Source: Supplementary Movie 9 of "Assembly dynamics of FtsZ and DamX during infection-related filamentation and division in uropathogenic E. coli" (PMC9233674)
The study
The authors use time-lapse and super-resolution microscopy to study how uropathogenic E. coli (strain UTI89) grow and divide, both in ordinary culture and after release from infected human bladder cells. They focus on two division-associated proteins, FtsZ and DamX.

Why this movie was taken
It compares ordinary growth, without infection, of cells with and without the damX gene in two strain backgrounds. Four labelled panels: top left, wild-type BW25113 (a non-pathogenic K-12 strain); top right, wild-type UTI89; bottom left, BW25113 with damX deleted; bottom right, UTI89 with damX deleted. The images are bright-field, with no fluorescent marker. The methods describe live imaging on LB agarose pads at 37 °C, of cells from LB culture. The printed clock runs from 0 to 120 min over 25 frames, so about 5 min per frame if evenly spaced. Scale bar 4 µm.

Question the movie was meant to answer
How do cell length, growth and division compare over two hours between cells with and without damX, in each of the two strains?

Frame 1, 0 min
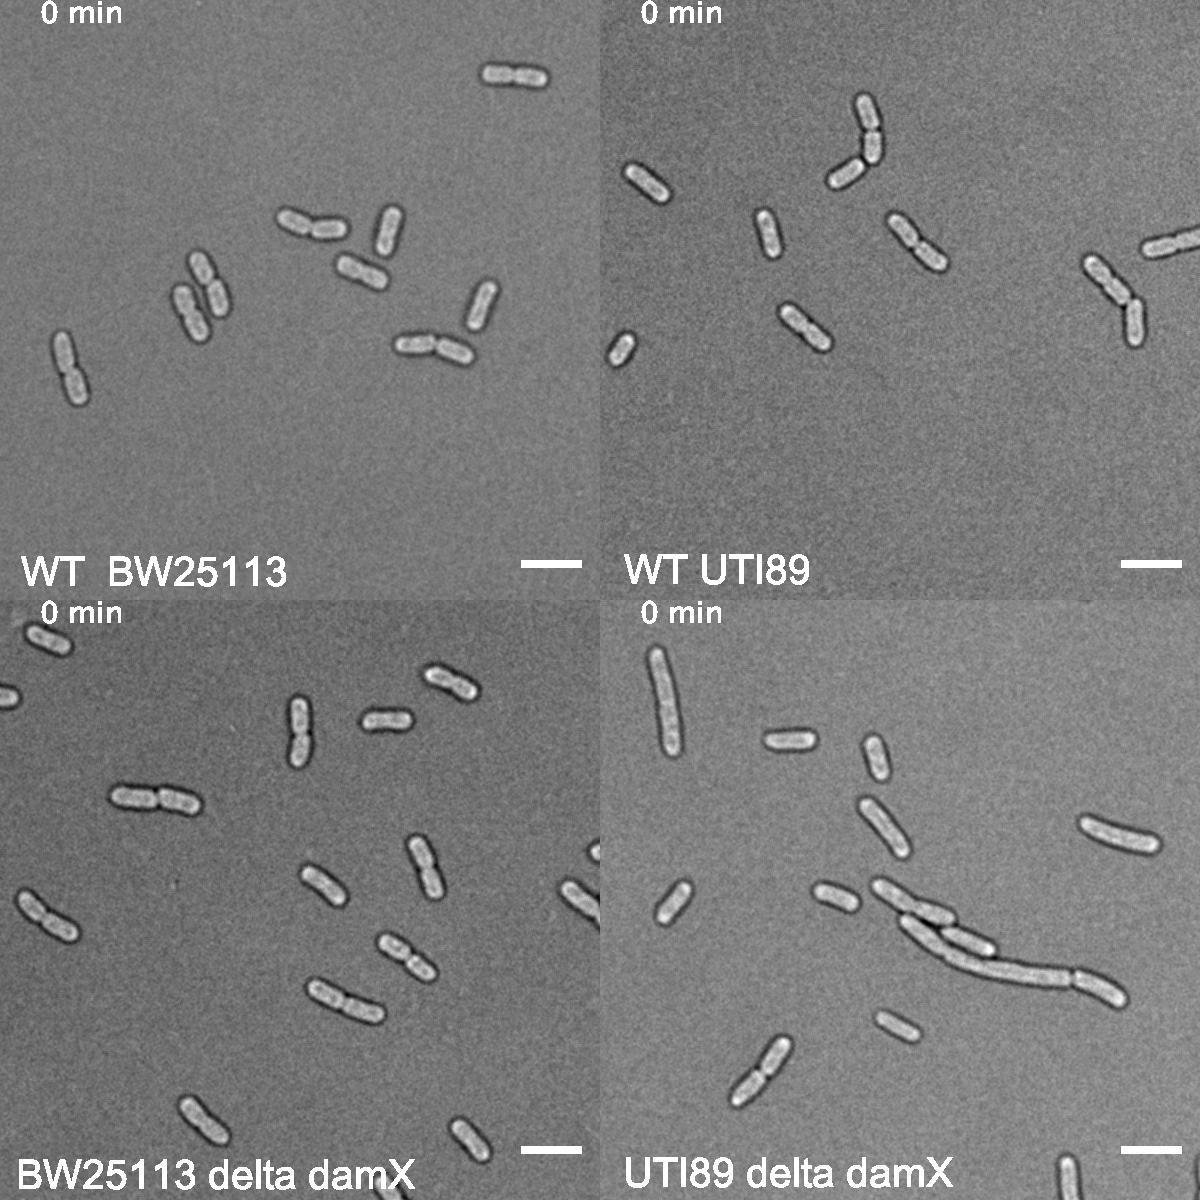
These are rod-shaped *E. coli* growing on nutrient agarose at 37 °C. Each rod lengthens by inserting new peptidoglycan along its side wall while keeping its width nearly constant. From other work, FtsZ then polymerises into a ring at midcell and recruits the divisome, which builds the septum. DamX reaches the division site in an FtsZ-dependent way, without needing FtsA, FtsQ or FtsN, and can form rings before constriction; its SPOR domain is thought to bind glycan strands stripped of their peptides, and it stimulates the wall synthase PBP1B (PMC7642682). In K-12, losing DamX alone has no detectable effect or causes mild chaining, probably because other SPOR proteins overlap with it. The experiment asks whether that holds in uropathogenic UTI89, where DamX also matters for infection-related filamentation (PMC4981707).

All four populations already look to be in active growth, since each contains both short rods and cells pinched at midcell. Both wild types and BW25113 ΔdamX are mostly 3–6 µm long, many with deep central constrictions, so K-12 cells evidently constrict without DamX. UTI89 ΔdamX is more mixed: ordinary rods and a constricting pair lie beside a cell of about 7 µm and a filament of about 12 µm, with a 4 µm cell set off at one end by a sharp constriction or completed septum. Division there seems delayed or skipped in some cells but not abolished. Bright-field shows only outlines, so FtsZ rings and chromosomes are not visible.

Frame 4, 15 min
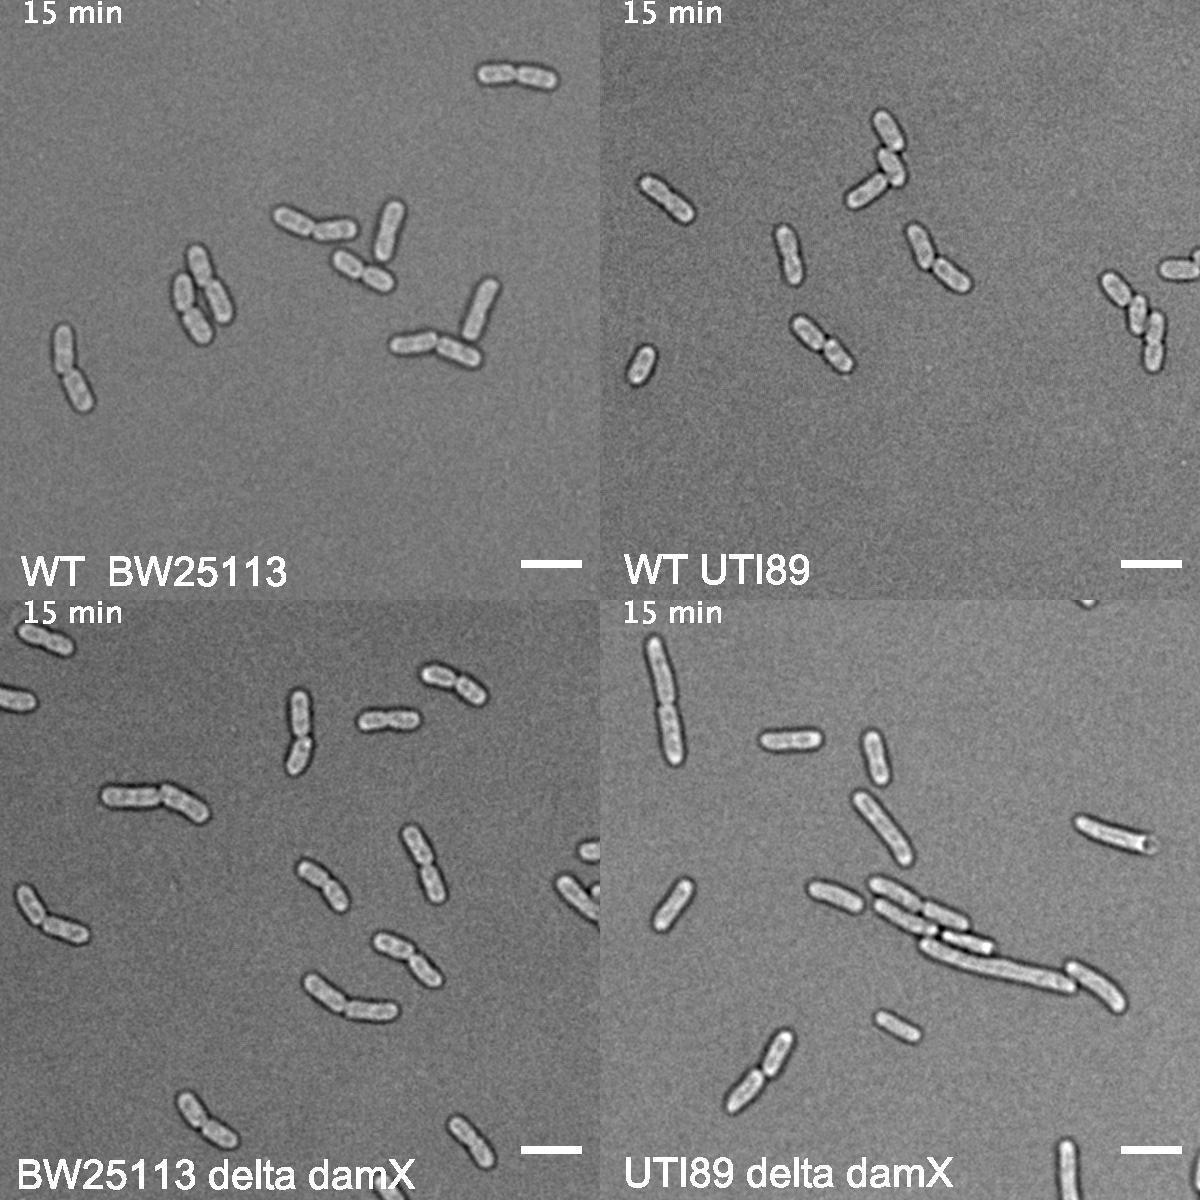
Rods in all four populations keep elongating, and the divisomes already at work complete their septa, so within 15 min many pinched cells become pairs hinged at their new poles. Those bends suggest septal wall is being split by amidases, as known from *E. coli*, while the daughters lengthen and push apart. BW25113 ΔdamX keeps pace: rods with little or no waist at the start are now sharply pinched or kinked pairs, which argues against a major constriction defect there. Most tracked cells lengthened by about 15–25%, in both wild types and in growing UTI89 ΔdamX cells.

In UTI89 ΔdamX, the 7 µm cell grows to about 8.5 µm and constricts deeply at midcell. By 10 min the filament has released a roughly 4 µm piece from its other end, leaving about 10 µm undivided, so its divisomes work near the ends. A 6 µm rod still shows no clear waist. One small cell has not grown, and another has stopped elongating and its end now looks shrunken, probably from plasmolysis or envelope damage.

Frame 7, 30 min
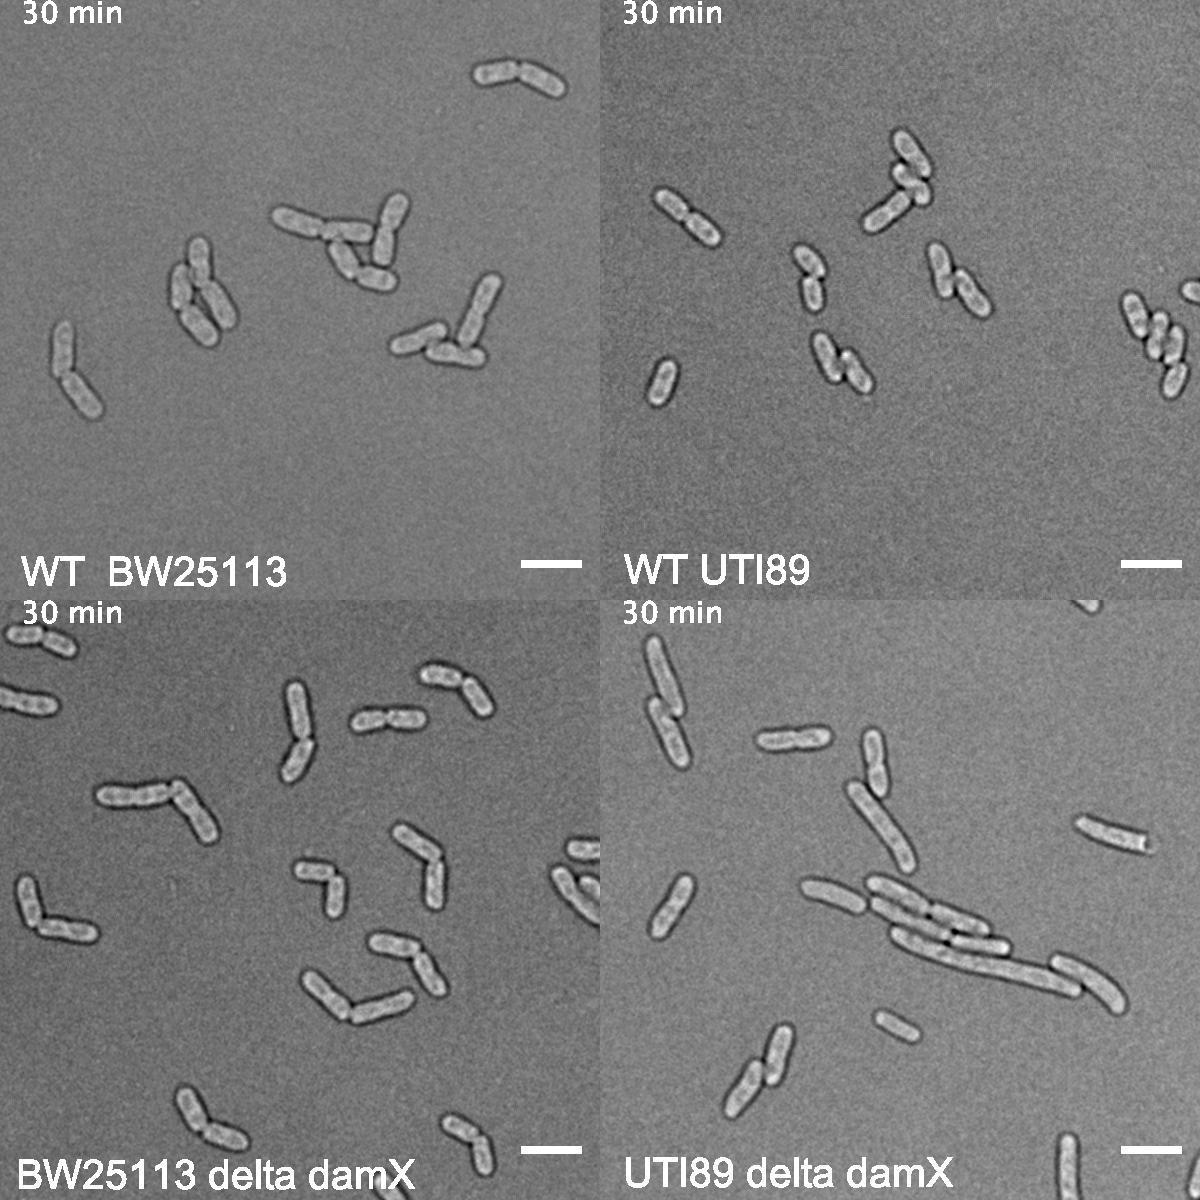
Daughters are now separating while a new round of septation begins. In UTI89, many sister cells slide past each other, so their new poles lie side by side; elongation is probably pushing sisters past one another once little wall still joins them. UTI89 ΔdamX does this too: the two halves of the former 8.5 µm cell now overlap, so a long cell without DamX can complete division. Sisters in both BW25113 strains more often stay hinged, some at nearly right angles in ΔdamX.

Rods without a waist in BW25113 wild type now pinch, as do two ordinary-length UTI89 ΔdamX rods. The mutant filament grows from about 10.5 to 13 µm with no clear constriction, and the 6 µm rod reaches 7 µm without one. Their continued growth suggests delayed division, not altered growth, as the cause of their length; in other work, UTI89 ΔdamX grows in LB at a rate comparable to wild type (PMC4981707). The filament's 4 µm neighbour at the opposite end, set off at the start, now slides along it, confirming that the two are separate cells. The small cell and the one with the shrunken end remain arrested.

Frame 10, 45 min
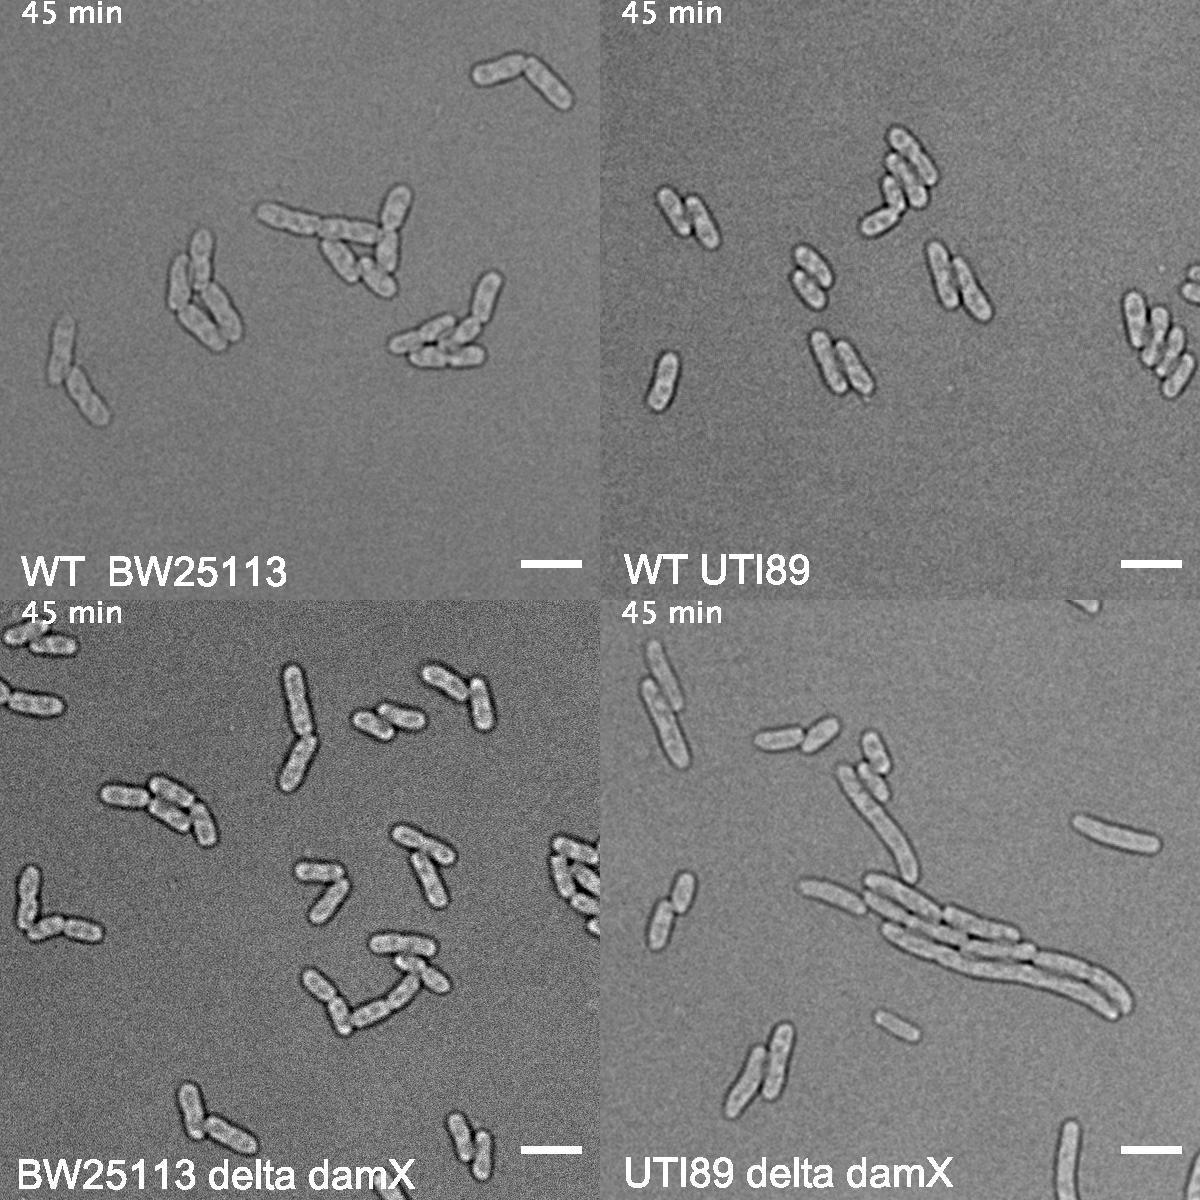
Most populations are completing a second round of septation, and daughters are parting. In BW25113 ΔdamX, two hinged pairs have become zigzag groups of several cells, and one end-to-end pair slipped sideways within about 5 min. Such abrupt shifts probably follow the loss of the last wall or outer-membrane links. Sliding is thus not peculiar to UTI89. Both wild types also add septa, and UTI89 sisters increasingly lie in parallel.

UTI89 ΔdamX keeps its mixed behaviour: three ordinary-length rods split at midcell, while the undivided 7 µm rod reaches about 9 µm without a clear waist. The filament reaches about 16–17 µm with at most a shallow indentation off-centre. Both lengthen by about a quarter, so wall synthesis outpaces division in these cells, whether septa are not starting or are stalled early.

The mutant rod with the shrunken end refills it between 40 and 45 min and is again a smooth 6 µm rod, so its membrane still holds and reversible plasmolysis is likelier than lethal envelope damage. By contrast, one daughter of the former 8.5 µm cell has not lengthened since 30 min, staying at about 5 µm while its sister grows to about 6 µm. The small cell also remains arrested.

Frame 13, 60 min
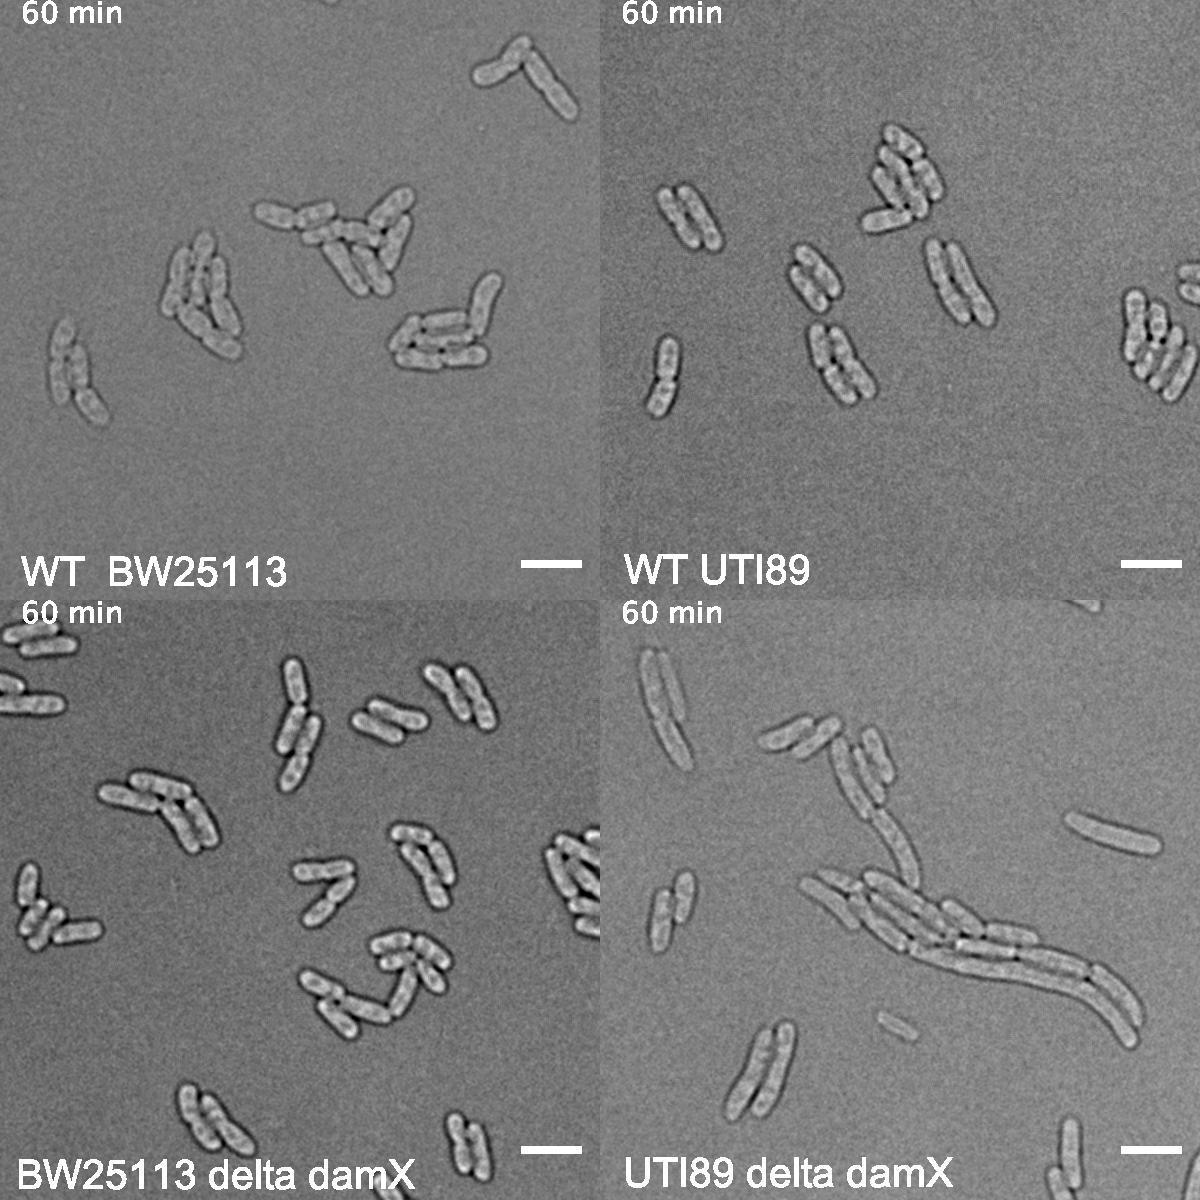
The delayed divisions in UTI89 ΔdamX are now being completed. The rod that reached 9 µm without a clear waist notches near midcell by 50 min and by 60 min is two daughters of roughly 5.5 µm each, from a total of about 11 µm. Its divisome was late but could still close a septum without DamX. The filament grows to about 18 µm by 50 min while its off-centre indentation deepens, and by 55 min a septum has cut off a roughly 5 µm end piece. That leaves about 15 µm, which lengthens to 16–17 µm by 60 min, so again the filament divides near an end. Shorter mutant sisters realign side by side as in wild type. The once-plasmolysed rod lengthens modestly without a waist.

Two mutant cells behave differently: the arrested small cell and the non-growing daughter of the former 8.5 µm cell lose contrast more than their growing neighbours. Leakage of cytoplasm would do this, although a change of focus adds to it across the whole panel.

Both wild types and BW25113 ΔdamX keep elongating and septating. Many BW25113 ΔdamX sisters fold from hinged chains into parallel rows within 5–10 min, ending side by side as the UTI89 sisters did earlier.

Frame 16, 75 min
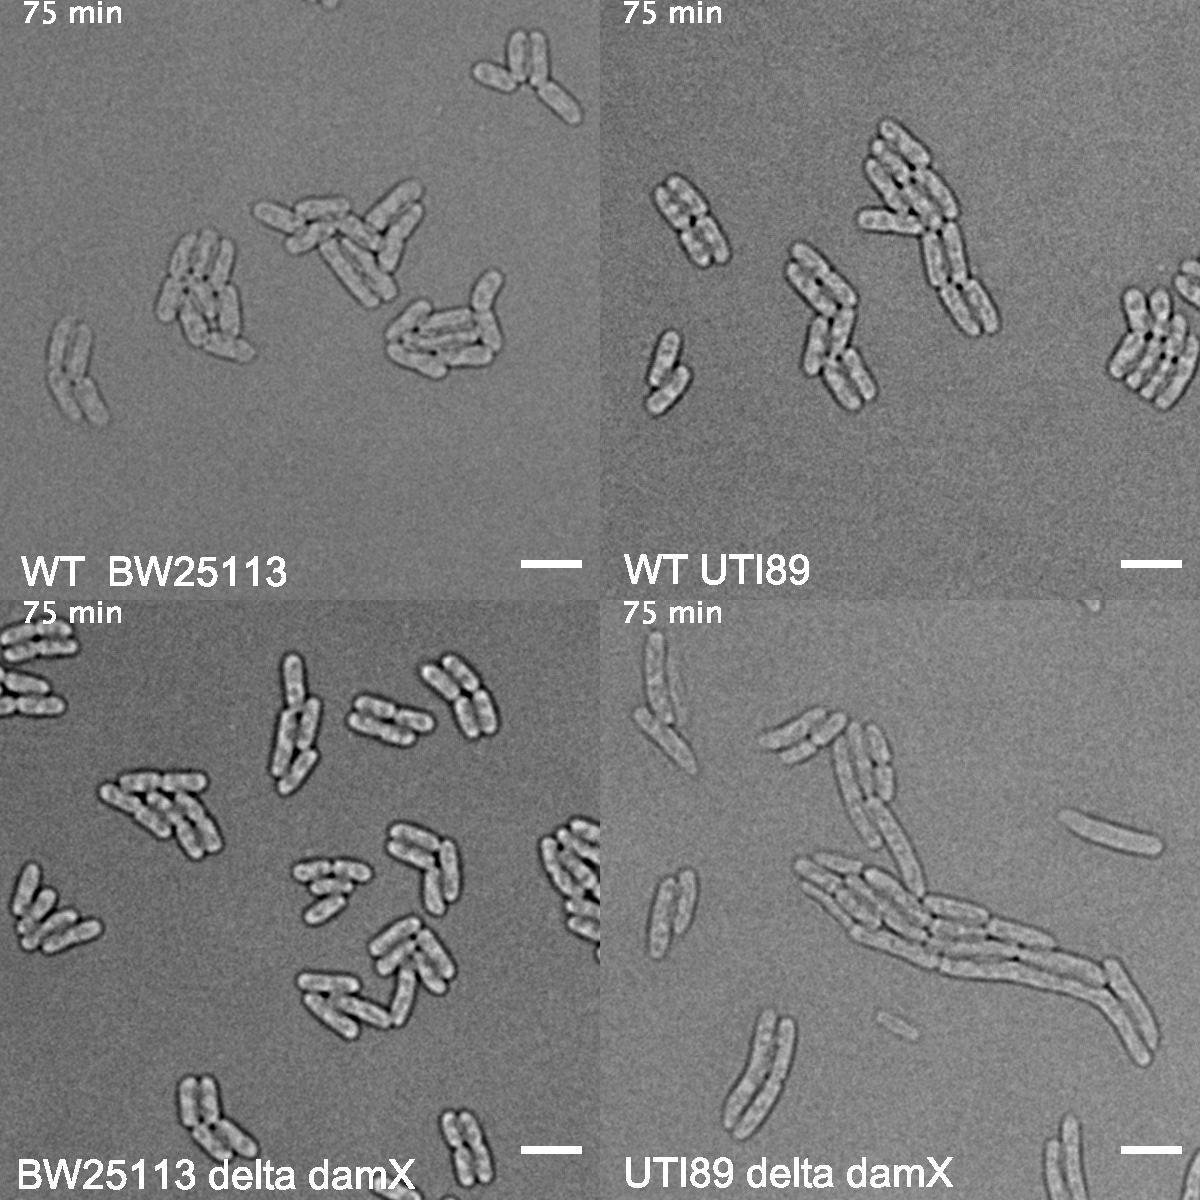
Cells in both wild types and in BW25113 ΔdamX are closing another round of septa, and the newborn cells quickly fold alongside one another. In wild-type BW25113, a hinged pair becomes four cells, its two inner cells swinging parallel by 70–75 min. UTI89 pairs become compact two-by-two groups, and similar groups form in BW25113 ΔdamX. Division keeps up with elongation here, so cells stay short without DamX in K-12.

UTI89 ΔdamX still mixes timely and late division. The filament grows from about 16–17 to 20 µm by 70 min and then divides near its end once more: a notch appears at 70 min, and by 75 min a piece of about 6 µm is set off, leaving about 16 µm. Its undivided length is therefore held down by cutting at the end, not by slower growth. A bend about 5 µm from its opposite end may mark another septum, though pushing by neighbours could also cause it. Two side-by-side cells lengthen from about 6.5 to 8.5 µm, with at most a faint first notch in one, so their septation also lags. The once-plasmolysed rod reaches about 7 µm unpinched.

The non-growing daughter of the former 8.5 µm cell fades to a faint outline beside its sister, which stays visible and divides by 65 min. Loss of its contents is therefore likelier than defocus alone. The arrested small cell has faded too.

